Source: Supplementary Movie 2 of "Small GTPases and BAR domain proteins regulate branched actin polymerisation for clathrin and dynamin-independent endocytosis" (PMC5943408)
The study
The authors use live TIRF microscopy of cultured cells to find where and when vesicles of the CLIC/GEEC endocytic pathway form, and to ask which proteins are present at those sites.

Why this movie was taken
It illustrates the pH pulsing assay, as a zoom from Supplementary Movie 1. AGS cells (human gastric line) co-express SecGFP-GPI, a cargo carrying a pH-sensitive GFP, and mCherry-ARF1, a tagged small GTPase. Buffer is switched between about pH 7 and pH 5.5 every 3 s at 30 °C. Cell-surface SecGFP is bright at pH 7 and reversibly quenched at pH 5.5; SecGFP sealed off from the acidic buffer in a new vesicle is not quenched. Three greyscale panels: SecGFP-GPI at pH 7 (left), SecGFP-GPI at pH 5 (middle), mCherry-ARF1 from both pH phases (right). A yellow circle is the authors' mark for a detected event. The red clock runs from 138 to 168 s over 6 frames, about 6 s apart. No scale bar is seen in the frames supplied.

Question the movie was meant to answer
Can the formation of a single SecGFP-GPI vesicle be detected in real time, and what does the ARF1 signal do at that place?

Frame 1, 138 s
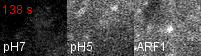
The basal plasma membrane of a gastric epithelial cell is being watched for the moment a patch of it is sealed off inside the cell. SecGFP-GPI is held in the outer leaflet by its lipid anchor, so its GFP faces the medium. In other work, such GPI-anchored proteins enter through CLIC/GEEC carriers, which bud without clathrin or dynamin and depend on ARF1, its exchange factor GBF1, Cdc42 and actin. ARF1 cycles between the cytosol and membranes, binding membrane when GTP-loaded. Acid quenches cargo still open to the medium, including cargo in a pit with an open neck, so a new spot that persists at pH 5 would report scission.

At 138 s the cargo at pH 7 is faint and diffuse, with no obvious cluster. ARF1 is already concentrated in one bright punctum near the middle of the field, above a hazy pool that is probably cytosolic and loosely membrane-bound protein. The matching place at pH 5 has no distinct protected spot, so no closed vesicle is detectable there yet. Fainter pH 5 spots elsewhere are probably vesicles internalised earlier. The ARF1 punctum could mark a forming carrier, but ARF1 also sits on Golgi-derived and endosomal membranes, so its role is still open.

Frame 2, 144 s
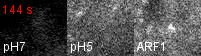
ARF1 stays concentrated at the same site through another full pH cycle, yet no cargo has been sealed off there. The punctum is still about as bright at 144 s, and its slightly broader outline is too close to the noise to read as growth. Six seconds of persistence argues against a brief chance collision with the membrane. More likely ARF1 is held on a small membrane domain, with GTP-loaded molecules probably being replenished as others hydrolyse GTP and leave. A docked endosome or Golgi-derived carrier would look the same.

The matching place at pH 5 remains without a distinct spot, and cargo at pH 7 is still diffuse. Either the membrane there is still open to the medium, or it holds too little SecGFP-GPI to detect. Elsewhere, one protected spot has lost about half its contrast, a real drop above the noise, while another persists. The dimming vesicle has probably moved a little deeper in the evanescent field; acidification inside it would also dim the GFP.

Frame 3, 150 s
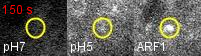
A small amount of SecGFP-GPI has probably just been sealed off from the medium at the ARF1 site. At pH 5, a small, grainy cluster appears inside the authors' mark where there was no distinct spot at 144 s. It stands at about twice the contrast that noise reaches at comparable places, so it is a real local rise, though seen in one frame. If it is a new vesicle, its neck closed between these two acid exposures, trapping near-neutral fluid that keeps the GFP fluorescent. The acid pulse also left the cargo signal higher across the cell, so surface GFP may be incompletely quenched. That alone should not make a cluster here, because cargo at pH 7 shows none. An older vesicle moving into the evanescent field could look similar, and persistence through later acid pulses would help to separate them.

ARF1 holds steady at the same place, no brighter than at 138 s, so this frame gives no sign of a burst of ARF1 loading around scission. In the longer recording from which this clip is taken, a bright ARF1 structure had already wandered within about half a micrometre of this site for nearly two minutes. That fits a long-lived membrane, perhaps a docked endosome, at least as well as ARF1 recruited to build this carrier. In other cells activated ARF1 does mark nascent pinosomes (PMC2728541), so a role remains possible.

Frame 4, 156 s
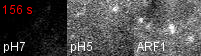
The cargo sealed off at 150 s has largely gone from view at the ARF1 site. At pH 5 the small cluster has sunk nearly into the background, while an older protected spot nearby stays visible, so detection has not failed across the field. A real vesicle could have moved deeper, out of the evanescent field, or begun to acidify inside, though six seconds is short for that. Early loss does not rule out scission: among the 43 events the authors mark in the longer recording, only about half keep a clear protected signal one acid pulse later. It does leave this event without the support that persistence would give.

ARF1 remains strongly concentrated there, now slightly elongated. If a vesicle did leave, much of the ARF1 did not go with it, perhaps staying on the plasma membrane or a neighbouring endosome. Other ARF1 puncta have become distinct without clear protected cargo at matching places, so ARF1 enrichment alone does not identify a cargo-containing vesicle. The pH 7 signal dims across the field, so it does not show local cargo loss.

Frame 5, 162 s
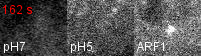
ARF1 is still being held at this one site, now for at least 24 s, while the other ARF1 puncta that were distinct at 156 s have faded into, or close to, the background. Those were probably brief membrane visits or carriers passing through the evanescent field. The marked site has instead kept its ARF1, and the punctum is now broader and more rounded than the elongated form at 156 s. Continued GTP loading on a stable domain would explain this, as would a docked endosome.

No protected cargo has returned there: the matching place at pH 5 is at background in this acid pulse, and the older protected spot nearby has also dimmed. The case for scission at 150 s therefore rests on one frame with a clear local rise, and much of the ARF1 did not leave with any vesicle that formed. Surface SecGFP-GPI at pH 7 has recovered diffusely across the field, so the dip at 156 s was not cargo removal. Incomplete neutralisation of the medium is a likelier cause than a focus shift, because the ARF1 haze stayed constant.

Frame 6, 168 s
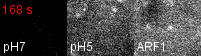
The cell is now losing ARF1 from the marked site: after at least 24 s of strong enrichment, the punctum shrinks and its contrast halves while the surrounding ARF1 haze stays about as bright, so the loss is local. GTP hydrolysis may be releasing ARF1 to the cytosol faster than it is reloaded, or the membrane carrying it may be moving deeper. One frame cannot separate these, or show that the loss will last. A weaker ARF1 punctum about 2 µm away, faint at 162 s, brightens again, also without distinct protected cargo.

Nothing distinct returns at the marked site at pH 5, so this clip leaves scission at 150 s seen once and without later confirmation. Elsewhere, an older protected spot brightens again and others become distinct, favouring vesicles moving within the evanescent field over progressive acidification as the cause of earlier dimming.

Surface cargo at pH 7 looks almost absent here, but the longer recording shows the same frame still exposed, with the signal down by about 30% around the site and by a similar amount across the cell. The clip's display cuts this off to black. So broad a drop is not local uptake; incomplete neutralisation is one possible cause.

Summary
In this gastric epithelial cell, SecGFP-GPI sits in the outer leaflet of the basal membrane, where acid quenches it until a vesicle seals it off from the medium. ARF1 cycles between cytosol and membrane, binding when GTP-loaded. In other work, ARF1 and its exchange factor GBF1 support CLIC/GEEC budding (PMC2728541).

At 138 and 144 s ARF1 is already concentrated at one site, with no distinct acid-protected cargo there. At 150 s a small protected cluster appears inside the authors' mark, at about twice the contrast that noise reaches, while ARF1 stays much as before; this is the one moment consistent with scission. By 156 s that cargo is nearly at background, and it does not return. ARF1 stays strongly enriched through 162 s, then halves in contrast at 168 s, probably through GTP hydrolysis or movement out of the evanescent field. Other ARF1 puncta come and go, and older protected spots fluctuate elsewhere. Surface cargo at pH 7 stays diffuse when visible; at 168 s the clip shows it nearly black, but the longer recording shows a cell-wide dimming of about 30%.

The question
The movie answers partly. The assay can catch one candidate scission event between acid pulses, because 144 to 150 s shows the expected change from no distinct protected spot to a clear local rise. The rise lasts one frame, coincides with a cell-wide rise in the acid-phase signal, and is nearly lost by 156 s, so this clip alone does not establish a vesicle. Early loss is common, however: of 43 events marked in the longer recording, only about half keep a clear protected signal one pulse later. ARF1 is present from 138 s, shows no burst at 150 s, persists through 162 s and declines at 168 s. In the longer recording it is bright within about half a micrometre of this site from about 36 s, nearly two minutes before the candidate event. This shows local association with a long-lived ARF1 structure, not recruitment timed to scission, and not a causal role.

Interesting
1. ARF1 both precedes and outlasts the candidate vesicle: in the longer recording it stays at the site, at about half strength or less for most of the time, to the end at 234 s. It may sit on a docked endosome or a stable membrane domain. Moderate confidence in the persistence, low in the explanation. Imaging GBF1 and an endosome marker together would test this.

2. This event has unusually strong ARF1. In the longer recording only about 9 of 43 marked sites have a clear ARF1 punctum one frame before the event, and this is among the strongest. ARF1 may be brief, dim or absent at most sites, or this site may lie beside an unrelated ARF1 organelle. Low confidence, since the longer recording is one cell with a coarse 6 s interval. Aligning many events, faster imaging, position-randomised controls and acute GBF1 inhibition would test it.

3. The most persistent protected spot in the clip keeps nearly the same place with no matching ARF1 punctum, and the longer recording shows it from the start and for most of its four minutes. It may be an older vesicle, tethered near the membrane and slow to acidify, that has shed ARF1. Moderate confidence in the mismatch, low in the explanation. Following vesicles from birth in ARF1 and cargo, with a lumenal pH sensor and actin perturbation, would test it.

